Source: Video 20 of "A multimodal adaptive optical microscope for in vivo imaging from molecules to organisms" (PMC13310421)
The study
The authors built MOSAIC, a microscope that switches between several imaging modes, all with adaptive optics to correct blur caused by the sample. They test it on cultured cells, expanded tissue, whole organisms and the brains of live mice.

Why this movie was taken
It is part of the demonstration of fast two-colour, two-photon point-scanning at the upright station, viewing the brain of an anaesthetised, head-fixed mouse through a cranial window. The mouse is described as Thy1-YFP-H, with a fluorescent protein in a sparse subset of neurons and their dendrites. Texas Red dextran was injected to label the vasculature. Colours are not keyed in the frames; orange-red is probably Texas Red and blue probably the neuronal label. After a title card there is one panel, a narrow strip stated as 83 × 12.8 µm, taken at 250 Hz (4 ms per image). The clock is in msec and reaches about 20 s. Scale bar 10 µm. Depth is not given.

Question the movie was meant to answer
What can be seen inside a brain capillary at this imaging speed, and how does it change over time?

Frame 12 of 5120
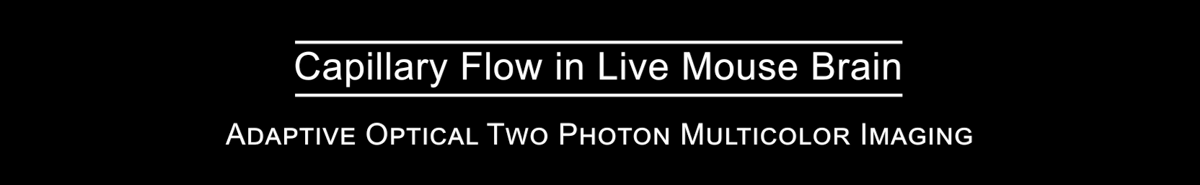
A brain capillary is a tube of endothelium only a few micrometres wide, wrapped by pericytes and astrocyte endfeet, and it delivers oxygen and glucose to the neurons around it. Tight junctions between the endothelial cells form the blood-brain barrier, so the injected Texas Red dextran should stay in the plasma. Blood cells exclude the dextran and should appear as dark gaps in labelled plasma. Red cells, about 6 µm across in mice, must deform and pass nearly in single file; larger, stiffer leukocytes can slow or plug the same vessel. In Thy1-YFP-H mice the sparse labelled neurons are mainly layer 5 pyramidal cells, whose dendrites would provide a fixed tissue reference.

In other mouse cortex studies, capillary red cells commonly travel at a few tenths of a millimetre to about 2 mm per second, so at 4 ms per image a cell would move roughly 1 to 8 µm between images. That should let single cells be followed, and 20 s is long enough to test whether their speed, spacing and flow stay steady, fluctuate or stall. Anaesthesia can itself alter vessel tone and flow.

The frame is only a title card announcing capillary flow, so the state of the vessel, its blood and the neurons is still unknown.

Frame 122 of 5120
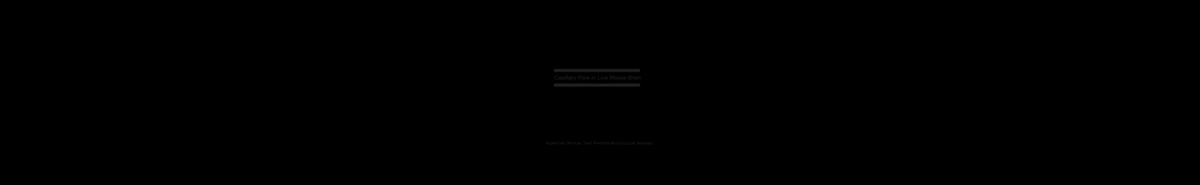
The capillary, its blood and the nearby neurons have still not come into view: the title card only shrinks and fades to black over this interval. The darkness is an edit, so it says nothing about dextran in the plasma or about whether blood is flowing. No clock is running yet, so these frames should not be counted as part of the roughly 20 s of recorded flow. The expectations about single-file red cells, their speed and possible leukocyte plugs remain untested.

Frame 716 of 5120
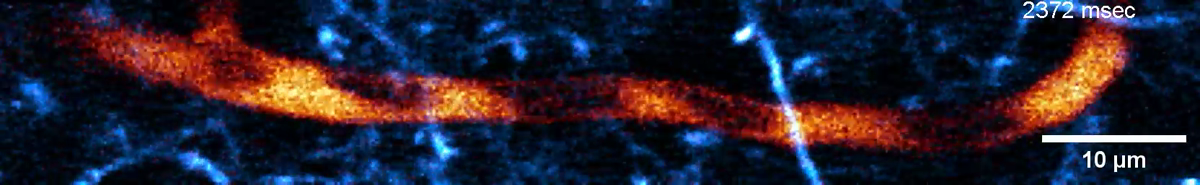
The capillary is perfused, with blood cells passing mostly one behind another, separated by slugs of Texas Red-labelled plasma. Blood moves away from the junction at about 0.6 mm/s: trains of gaps and slugs keep their order and reappear about 22 µm farther along after 36 ms. The dark gaps are several micrometres long in a lumen about 2.5 µm wide, so most are probably red cells squeezed and elongated to fit. Cells are scarce in the first half second, occupying about a fifth of the visible straight segment, and about twice that by 2 s. A gap near the far bend is absent at 1976 ms, then one is present again at 2372 ms, which argues against a lodged leukocyte there.

Where a side branch meets the vessel, the lumen is wider, about 3 µm, and cells often hug the branch-side wall, leaving a plasma layer opposite. Probably the junction steers cells to that side, though whether the branch feeds or drains the capillary is unclear.

The dextran stays within the vessel, with no visible leak, and the calibre is steady. The crossing neurites, probably YFP-labelled, hold position, so the changes come from the blood, not tissue motion.

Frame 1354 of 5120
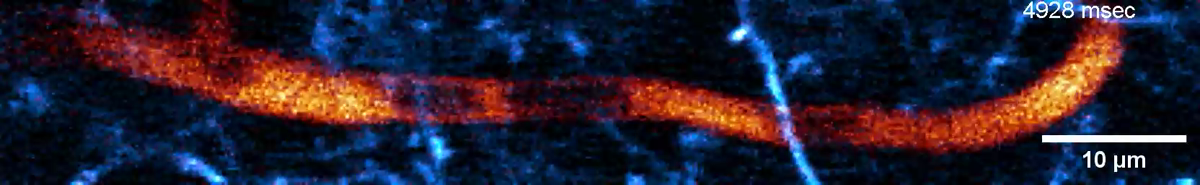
The capillary stays perfused, but the number of red cells inside it fluctuates. At 3236 ms an unbroken plasma column about 30 µm long runs from the junction into the straight segment, leaving only about two clear gaps beyond. By 4100 ms cells are crowded mid-segment, and at 4928 ms two gaps there are separated by a plasma slug only 1 to 2 µm long. Tube haematocrit, and so probably local oxygen delivery, therefore varies within about a second. Uneven sharing of cells and plasma at branch points upstream is a likely source.

Speed varies too. Blood keeps moving away from the junction, typically at about 0.7 mm/s, but between about 4680 and 4820 ms gaps advance only about 13 µm in several 36 ms steps, or roughly 0.36 mm/s. The calibre does not narrow, so the slowing probably arises elsewhere in the network, and it is not a stall.

Just beyond the junction, a cell lies against the branch-side wall at 2804, 3668, 4100 and 4532 ms, but plasma fills that site at 3236 and 4928 ms, so no cell is permanently stuck there. This side preference would fit cells entering from the branch, or cells steered along its corner. No dextran leak is visible.

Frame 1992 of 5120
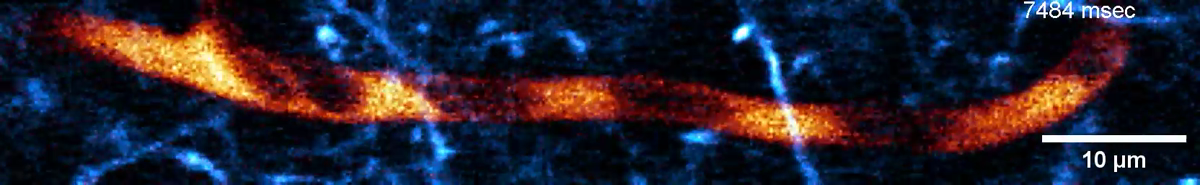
The capillary twice runs almost empty of cells, then swings to regular red-cell traffic without stalling. At 5144 ms, and again at 6008 ms, plasma fills it from the junction to the far bend, about 65 µm with no clear gap; within 36 ms new cells have entered. By 7484 ms four or five gaps, one after another, are separated by plasma slugs of roughly 5 to 10 µm. Blood moves away from the junction throughout, slowing to roughly 0.4 mm/s near 5040 and 5250 ms and reaching about 0.8 mm/s by 7 s. Since calibre is steady, uneven cell supply from upstream is the likelier cause of the haematocrit swings, and the speed changes probably reflect pressure or resistance elsewhere in the network.

At 7052 ms a roughly 3 to 4 µm rounded gap, probably a red cell less squeezed in this wider space, sits where the branch joins; plasma replaces it by 7484 ms, so it has not lodged. Just beyond, cells again hug the branch-side wall at 5360, 6656 and 7484 ms.

The main arm beside the junction is dim at 5360 and 6224 ms while the branch mouth carries plasma, then bright at 7484 ms. Cells therefore probably occupy that arm too. Whether the branch feeds or drains the capillary remains unresolved, and no dextran leak is visible.

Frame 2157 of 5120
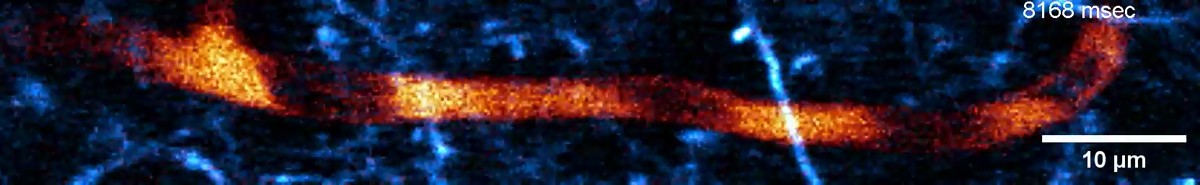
The capillary keeps exchanging cells and plasma, and its contents are rearranged within about a tenth of a second. Just beyond the junction, a gap about 3 µm across, probably a red cell, has plasma around it at 7592 ms. At 7700 ms a gap lies against the branch-side wall, and by 7808 ms a plasma slug about 16 µm long fills that site, so nothing has lodged. Similar mid-vessel patterns at 7484 and 7592 ms are not a stall: gap trains move away from the junction by about 27 µm in the 36 ms after 7484 ms, or 0.75 mm/s, so the visible cells are replaced between those views. Regular spacing can make successive cell trains look alike.

At 8024 and 8168 ms the gap past the junction spans most of the lumen, so the wall-hugging I described is common but not universal. At 8168 ms the branch mouth carries plasma while the main arm is dim, so the two arms can hold different contents at the same moment. The steady calibre argues against vessel constriction as the cause.

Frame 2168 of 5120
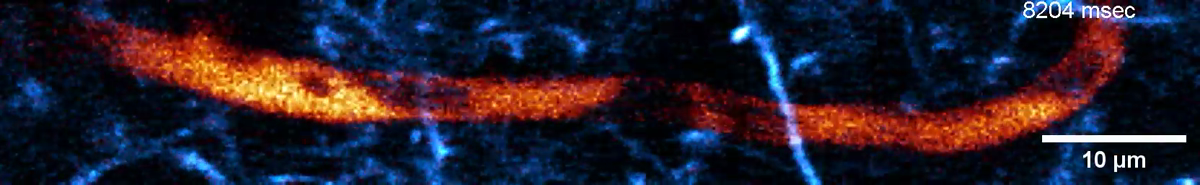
Within 36 ms the capillary moves its contents about 29 µm away from the junction, roughly 0.8 mm/s, and fresh blood enters behind them. At 8168 ms the branch mouth carries plasma and the main arm is dim, with a cell gap about 8 µm long just beyond. By 8204 ms dextran-labelled plasma runs about 20 µm from the main arm through that site, while the branch mouth has dimmed and is probably occupied by a cell. Haematocrit at one point can therefore change this quickly simply because the cells arrive unevenly, without any change in vessel calibre.

Within the new slug, plasma surrounds a dark body only about 2 µm across. It could be a platelet, or a red cell seen edge-on or only partly in the optical section; it is too small to suggest a leukocyte.

Downstream of the bend's crossing neurite, two plasma slugs are replaced by one about 19 µm long that was mid-vessel 36 ms earlier. A gap again lies mid-vessel, but it is a different one, probably the group of cells that lay just past the junction.

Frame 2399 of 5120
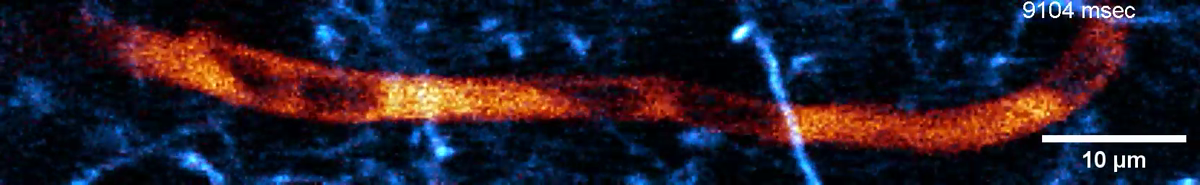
The capillary keeps drawing changing mixtures of cells and plasma through the junction, while its contents move away from it at about 0.8 mm/s. The two arms seem to take turns in some views: at 8348, 8492 and 8960 ms the branch mouth carries dextran while the main arm is dim; at 8816 and 9104 ms the main arm is brighter and the branch mouth dimmer. This is not a rule, because image by image the two brighten and dim almost independently. The branch could therefore be a second supply or a side exit.

Just beyond the junction, cells keep mainly to the branch side: in about four fifths of the images the plasma layer is thicker along the opposite wall, and it is never clearly thicker on the branch side. Thin plasma can still line the branch-side wall beside a gap, as at 8492 ms, and by 9104 ms two neighbouring gaps, each about 3 µm across, have plasma on both sides.

Past the crossing neurite, plasma is bright at 8204 and 9104 ms but a long stretch is cell-filled and dim at 8492 ms, so the similar endpoints reflect turnover, not a stall. Calibre stays steady.

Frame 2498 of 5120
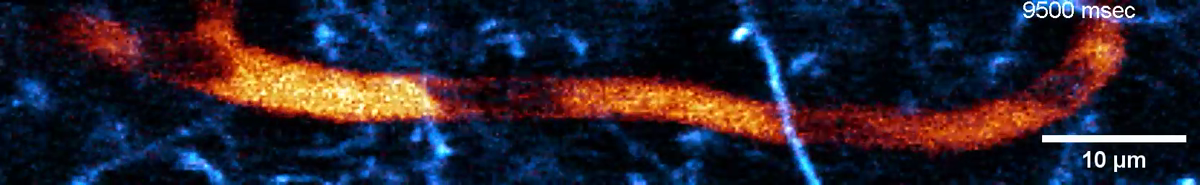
The capillary shifts from an irregular mix to a more evenly spaced train of cells. At 9248 ms a dim stretch about 15 µm long lies past the crossing neurite, probably several red cells travelling close together. By 9464 ms three gaps, each roughly 5 to 7 µm long, sit about 18 to 20 µm apart. Such even spacing is misleading: between 9464 and 9500 ms a shift of only about 7 µm also fits, but the steps just before and after it both give about 26 µm away from the junction. Blood is therefore probably moving at about 0.7 to 0.8 mm/s, and each cell lands near the place its leading neighbour held.

A gap lies at the branch's corner with plasma along the opposite wall at 9248, 9320 and 9392 ms. Either successive cells take the same path, or one lingers there briefly, as red cells can at the apex of dividing branch points (PMC11480766). By 9500 ms plasma continuous with the branch mouth fills that site while the main arm holds a gap, so no cell has lodged. Calibre stays steady.

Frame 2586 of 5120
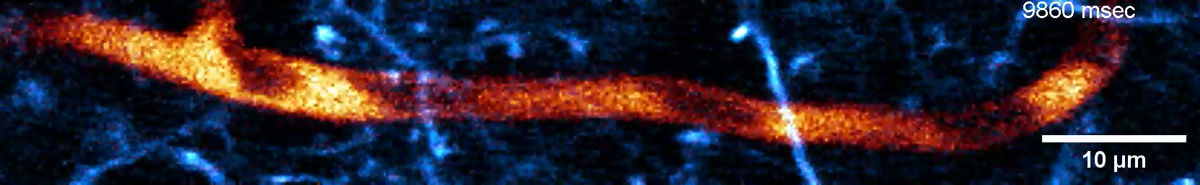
The capillary carries its blood away from the junction as an ordered train. Between 9644 and 9680 ms, a plasma slug about 15 µm long, with cells on both sides, reappears roughly 25 µm farther from the junction. Between 9824 and 9860 ms, two neighbouring slugs, one long and one short, keep their order and shift about 29 µm. By the displayed clock that is roughly 0.7 to 0.8 mm/s, close to the 0.71 mm/s average reported for cortical capillaries in awake mice (PMC6636997). Flow in this direction means at least one arm supplies the capillary, but the other could either join it or drain the junction.

From about 9750 ms, the main arm fills with plasma, and by 9824 and 9860 ms both arms are bright together. A cell lies against the branch-side wall with plasma from the main arm opposite. Side-by-side merging streams would look like this, but so would a cell steered along the corner of a dividing junction. Calibre stays steady.

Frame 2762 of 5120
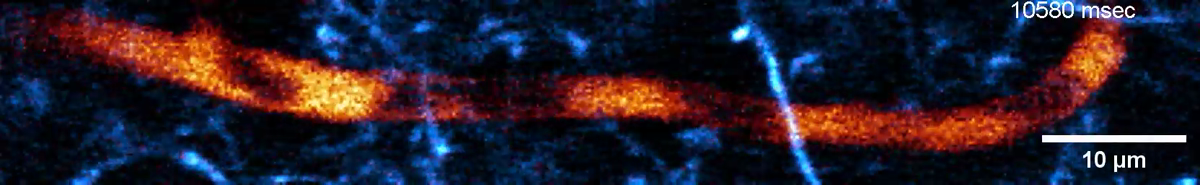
The main arm supplies the capillary, but the branch's role stays unresolved. In the recording so far, plasma in the main arm tends to reappear about 20 µm farther along after 36 ms, whereas the branch mouth gives no such clear forecast. At 10,220, 10,472 and 10,580 ms, plasma from the main arm tapers along the wall opposite the branch while cells lie on the branch side. At 10,112 ms the main arm is dim, probably cell-filled, while the branch mouth is bright and plasma about 20 µm long fills the whole lumen beyond. Plasma never clearly favours the branch-side wall here, so its side does not simply follow whichever arm carries it.

Downstream, haematocrit still swings. The far bend holds plasma about 20 µm long at 9968, 10,112 and 10,220 ms, then gains a cell gap by 10,328 ms, when a dim stretch of about 17 µm mid-vessel probably holds several bunched cells. The bend's persistence is not a stall: blood moves away from the junction at about 0.6 mm/s, dipping to roughly 0.35 mm/s just after 10,112 ms, and cells upstream are rearranged each time. Calibre stays steady.

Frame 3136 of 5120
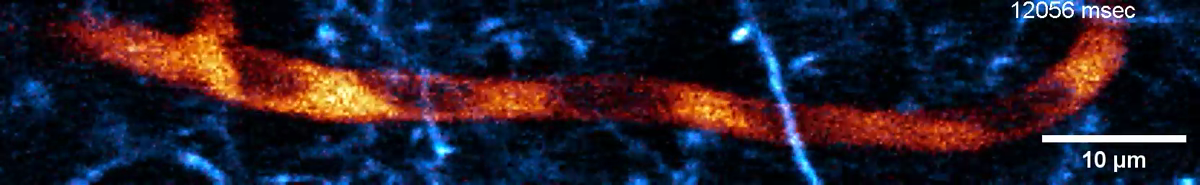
The capillary again swings from cell-poor to cell-rich blood within about a quarter of a second. At 11,084 ms an unbroken plasma column about 31 µm long fills the mid-vessel. By 11,336 ms that stretch holds a train of gaps, probably single red cells, about 9 µm apart, and by 11,552 ms a plasma slug of about 18 µm has returned. Blood moves away from the junction at about 0.7 mm/s, so the contents turn over between these moments and cell supply probably varies upstream, with steady calibre arguing against constriction.

The side preference persists for some distance: at 11,084, 11,804 and 12,056 ms, roughly 10 to 13 µm past the junction, slugs still end obliquely, with plasma along the wall opposite the branch and a cell on the branch side.

It does not depend on which arm is bright. At 10,832 and 11,804 ms the main arm is dim, yet plasma lines the opposite wall, perhaps delivered earlier or crossing from the branch. No cell lodges, and no leak is visible.

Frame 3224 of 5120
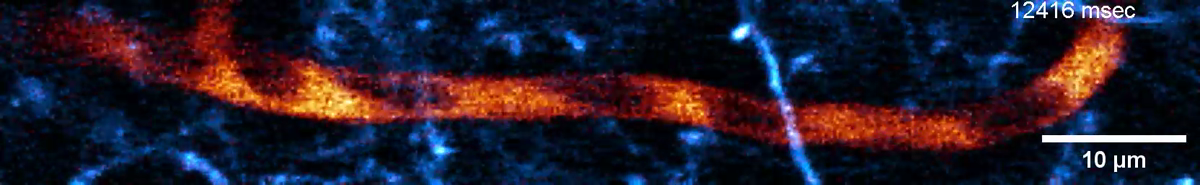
The capillary carries its cells and plasma away from the junction as a nearly rigid train. Between 12,200 and 12,236 ms three successive plasma slugs keep their order and reappear about 27 µm farther along. Between 12,308 and 12,344 ms another three do so at about 28 µm. By the displayed clock, both give roughly 0.75 to 0.8 mm/s, and every well-matched step in this interval falls between about 0.7 and 0.9 mm/s. The haematocrit swings occur even while speed changes this little, so uneven cell supply is the likelier cause. Slug order probably survives because cells nearly fill the lumen and trap plasma between them.

At 12,236 ms two cells lie along the branch-side wall while plasma lines the opposite wall for about 15 µm, showing how slowly the two sides mix. Plasma about 13 µm long fills the lumen just past the branch corner at 12,344 ms, and a gap occupies the corner again at 12,416 ms, so successive cells pass there without lodging. Calibre stays steady.

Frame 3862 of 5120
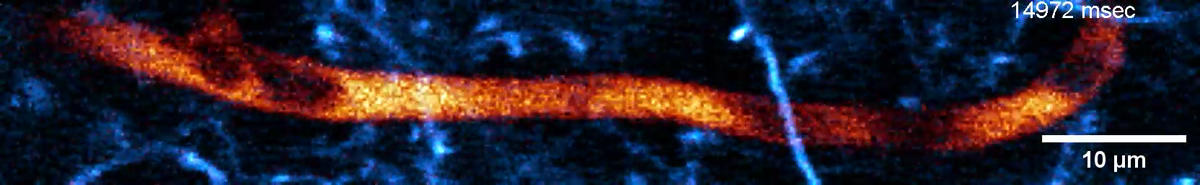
The capillary stays perfused for another 2.5 s, and its red-cell content still swings without settling. Plasma slugs of about 5 to 14 µm alternate with cells at 13,280 ms, but by 14,972 ms an almost unbroken plasma column of about 28 µm fills the mid-vessel, followed by a dim stretch of about 15 µm that probably holds several bunched cells. A similar dim stretch lies there at 12,848 ms, but plasma crosses that site at 13,280 and 14,108 ms, so it is recurring traffic, not a plug. Blood moves away from the junction at about 0.75 mm/s, mostly between 0.6 and 0.9 mm/s, so the contents turn over about four times between these moments.

At 14,540 ms plasma from the main arm runs past a cell on the branch side. At 13,712 ms, however, plasma at the branch mouth spans the junction and ends squarely against a cell. The side preference is therefore frequent but not absolute, and a cell that fills the lumen leaves no room for it. Calibre stays steady, with no visible leak.

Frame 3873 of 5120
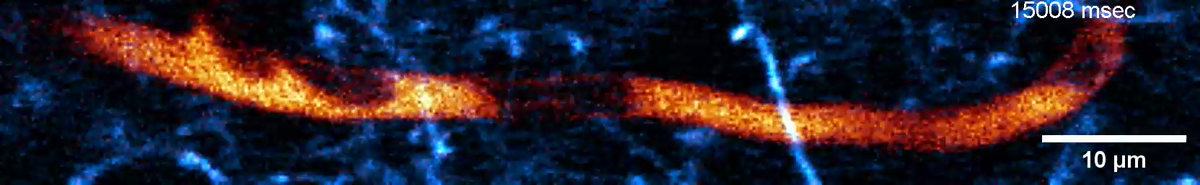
The capillary replaces its mid-vessel plasma with cells within 36 ms as blood moves away from the junction. Where a long plasma column ran at 14,972 ms, a gap about 10 µm long now sits, probably two red cells close together or one stretched cell. Faint dextran lines both walls beside it, as expected of a thin plasma film that lets squeezed cells slide along the endothelium.

The long column has moved about 23 µm away from the junction, or roughly 0.64 mm/s, and now reaches past the crossing neurite toward the bend; a shift the other way matches poorly. The gap behind it was probably just past the junction at the start.

Plasma now fills the main arm, reaches the branch mouth and tapers past cells on the branch side; a merging or a dividing junction could produce this. Calibre stays steady.

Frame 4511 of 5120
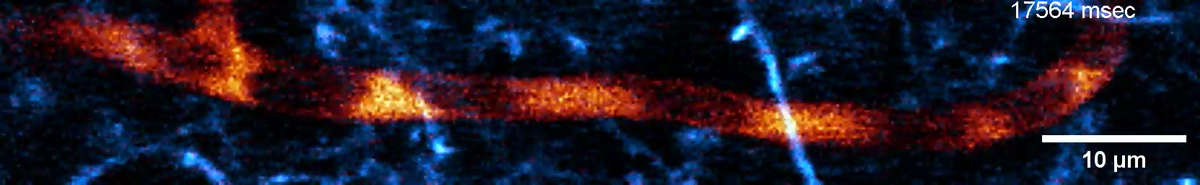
The capillary remains perfused, going from plasma-rich at the start of this interval to cell-rich at its end. At 15,440 ms a plasma column about 26 µm long fills the mid-vessel, and at 15,872 ms plasma runs nearly unbroken for about 37 µm from the main arm. By 17,132 ms a dim stretch of about 16 µm probably holds several bunched cells, and by 17,564 ms short slugs of roughly 2 to 9 µm alternate with gaps. Averaged over half seconds, cells occupy about 30 to 40% of the straight segment until 17 s and then begin to rise. Plasma recurs beside the crossing neurite and at the far bend, but its neighbours keep changing, so this is not a stall.

A rounded gap of about 3 to 4 µm, probably a red cell, sits in the branch mouth at 17,132 ms; plasma replaces it by 17,564 ms, so it did not lodge. Cells lie along the branch-side wall at 16,304 ms, yet gaps just beyond the junction span the lumen in the last two views, so lane choice remains variable. Blood continues away from the junction at about 0.7 mm/s. Calibre stays steady, with no visible leak.

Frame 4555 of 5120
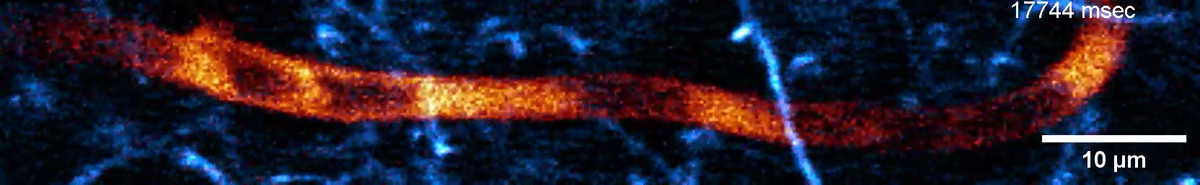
The capillary's blood moves away from the junction at roughly 0.7 mm/s. Between 17,600 and 17,636 ms two plasma slugs reappear about 26 µm farther along, keeping their order and slanted ends; by 17,672 ms the train has shifted about another 24 µm. A shift the other way fits much less well.

The train is not always rigid. At 17,708 ms an unbroken plasma column about 23 µm long fills the lumen around the crossing neurite, and no single shift explains the whole pattern well. A brief surge toward 1 mm/s fits best, though cells may also have rearranged.

At 17,672 ms plasma runs from the branch mouth to the opposite wall, beneath a branch-side cell, while the main arm is dim. Plasma on that wall therefore need not come from the main arm. Similar cell-sized gaps occupy the junction at 17,708 and 17,744 ms, so one cell may linger at the branch corner or a successor may replace it; plasma still turns over beyond, so flow is not blocked. Calibre stays steady.

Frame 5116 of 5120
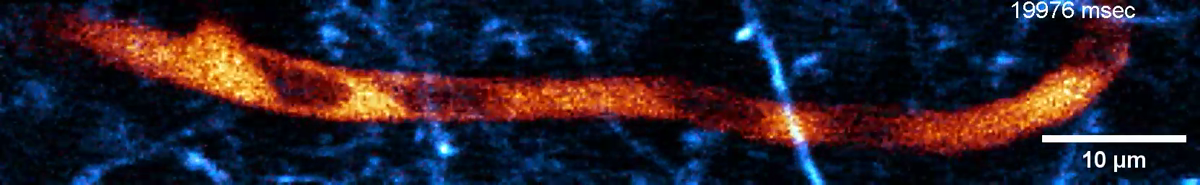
The capillary's blood speeds up toward the end of the recording, from about 0.8 mm/s near 18 s to about 0.9 mm/s in the last second, still away from the junction. Cells are also plentiful: at 18,500 ms red cells probably crowd most of the downstream half, leaving only small, dim plasma patches, yet by 18,860 ms distinct slugs have returned, and at 19,976 ms the far bend holds plasma about 14 µm long. Faster and denser traffic together probably raise red-cell flux. Since calibre is unchanged, the extra drive probably comes from elsewhere in the network.

A gap lies just beyond the junction in the views sampled here, but its position and shape change, from a rounded cell at the branch corner at 18,104 ms to an elongated one farther along at 19,976 ms. Successive cells probably pass there; brief lingering remains possible. At 18,500 and 18,860 ms plasma again tapers along the wall opposite the branch. At 19,616 ms one slug bulges away from the junction, as if pressed into the hollow rear of a parachute-shaped red cell.

Across about 20 s, speed also rises and falls about 8.8 times a second, probably the heartbeat. No stall lasting from one image to the next, lodged leukocyte, calibre change or dextran leak was visible.

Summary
A brain capillary carries red cells nearly in single file, with Texas Red-labelled plasma filling the spaces between them. Squeezed cells move past the endothelium on a thin plasma film, and their number at any moment (tube haematocrit) affects local oxygen delivery. This capillary, about 2.5 µm wide in its straight part, stayed perfused up to 19,976 ms, and its blood moved away from the junction throughout, typically at about 0.7 mm/s. The main arm supplies it; whether the branch joins or drains the flow is unresolved. Its contents kept changing: at 5144 and 6008 ms about 65 µm of vessel held no clear cell, at 7484 ms four or five gaps were spaced along it, and at 18,500 ms cells probably crowded the downstream half. Speed also changed, from roughly 0.35 to 0.4 mm/s in brief dips near 4.7 and 5.2 s to about 0.9 mm/s in the last second, with a faster rhythm of about 8.8 per second, probably the heartbeat. Calibre and the crossing, probably YFP-labelled, neurites stayed steady, so the changes come from the blood, with supply and pressure elsewhere in the network the likeliest cause. No lodged cell or dextran leak was visible.

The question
The movie answers this well. It clearly shows individual cell-sized gaps, probably red cells, separated by plasma, as at 7484, 14,972 and 19,976 ms. Their number and spacing change without settling, within 36 ms at any one place (8168 to 8204 ms). Direction and speed can be read from pairs 36 ms apart, such as 9644 to 9680, 12,200 to 12,236 and 14,972 to 15,008 ms; averaged over all pairs, the contents shift about 26 µm away from the junction, and no opposite shift comes close. No stall lasting from one image to the next was found. I saw views at least 36 ms apart, so shorter pauses remain open, and a few regular trains match more than one shift; the full 4 ms series would settle both. Cell type is inferred from size and shape.

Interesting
First, red cells kept mainly to the branch-side wall just past the junction: plasma was thicker along the opposite wall in about half of the images, and clearly thicker on the branch side in almost none. The side did not follow which arm carried plasma. I am confident of the pattern but not its cause. Merging streams could produce it, or cells steered along, or lingering at, the corner of a dividing junction. Following cells in every 4 ms image through both arms, in three dimensions, would decide.

Second, speed pulsed at about 8.8 Hz in both halves of the recording. Awake mouse heart rates of about 8 to 10.6 Hz are reported, somewhat lower under isoflurane (PMC12822393), so the heartbeat is probably reaching this capillary. I am confident of the rhythm, less of its source, which a simultaneous electrocardiogram would test. Slower swings over several seconds tended to bring faster flow and more cells together. This is only a handful of swings, so the link is tentative; recording the feeding arteriole, and repeating in awake mice, would test its origin and the part played by anaesthesia.

Third, a dark body about 2 µm across passed within plasma at 8204 ms. It may be a platelet, or a red cell edge-on or partly out of section; my confidence is low, from one view. A platelet label such as anti-GPIb would decide.

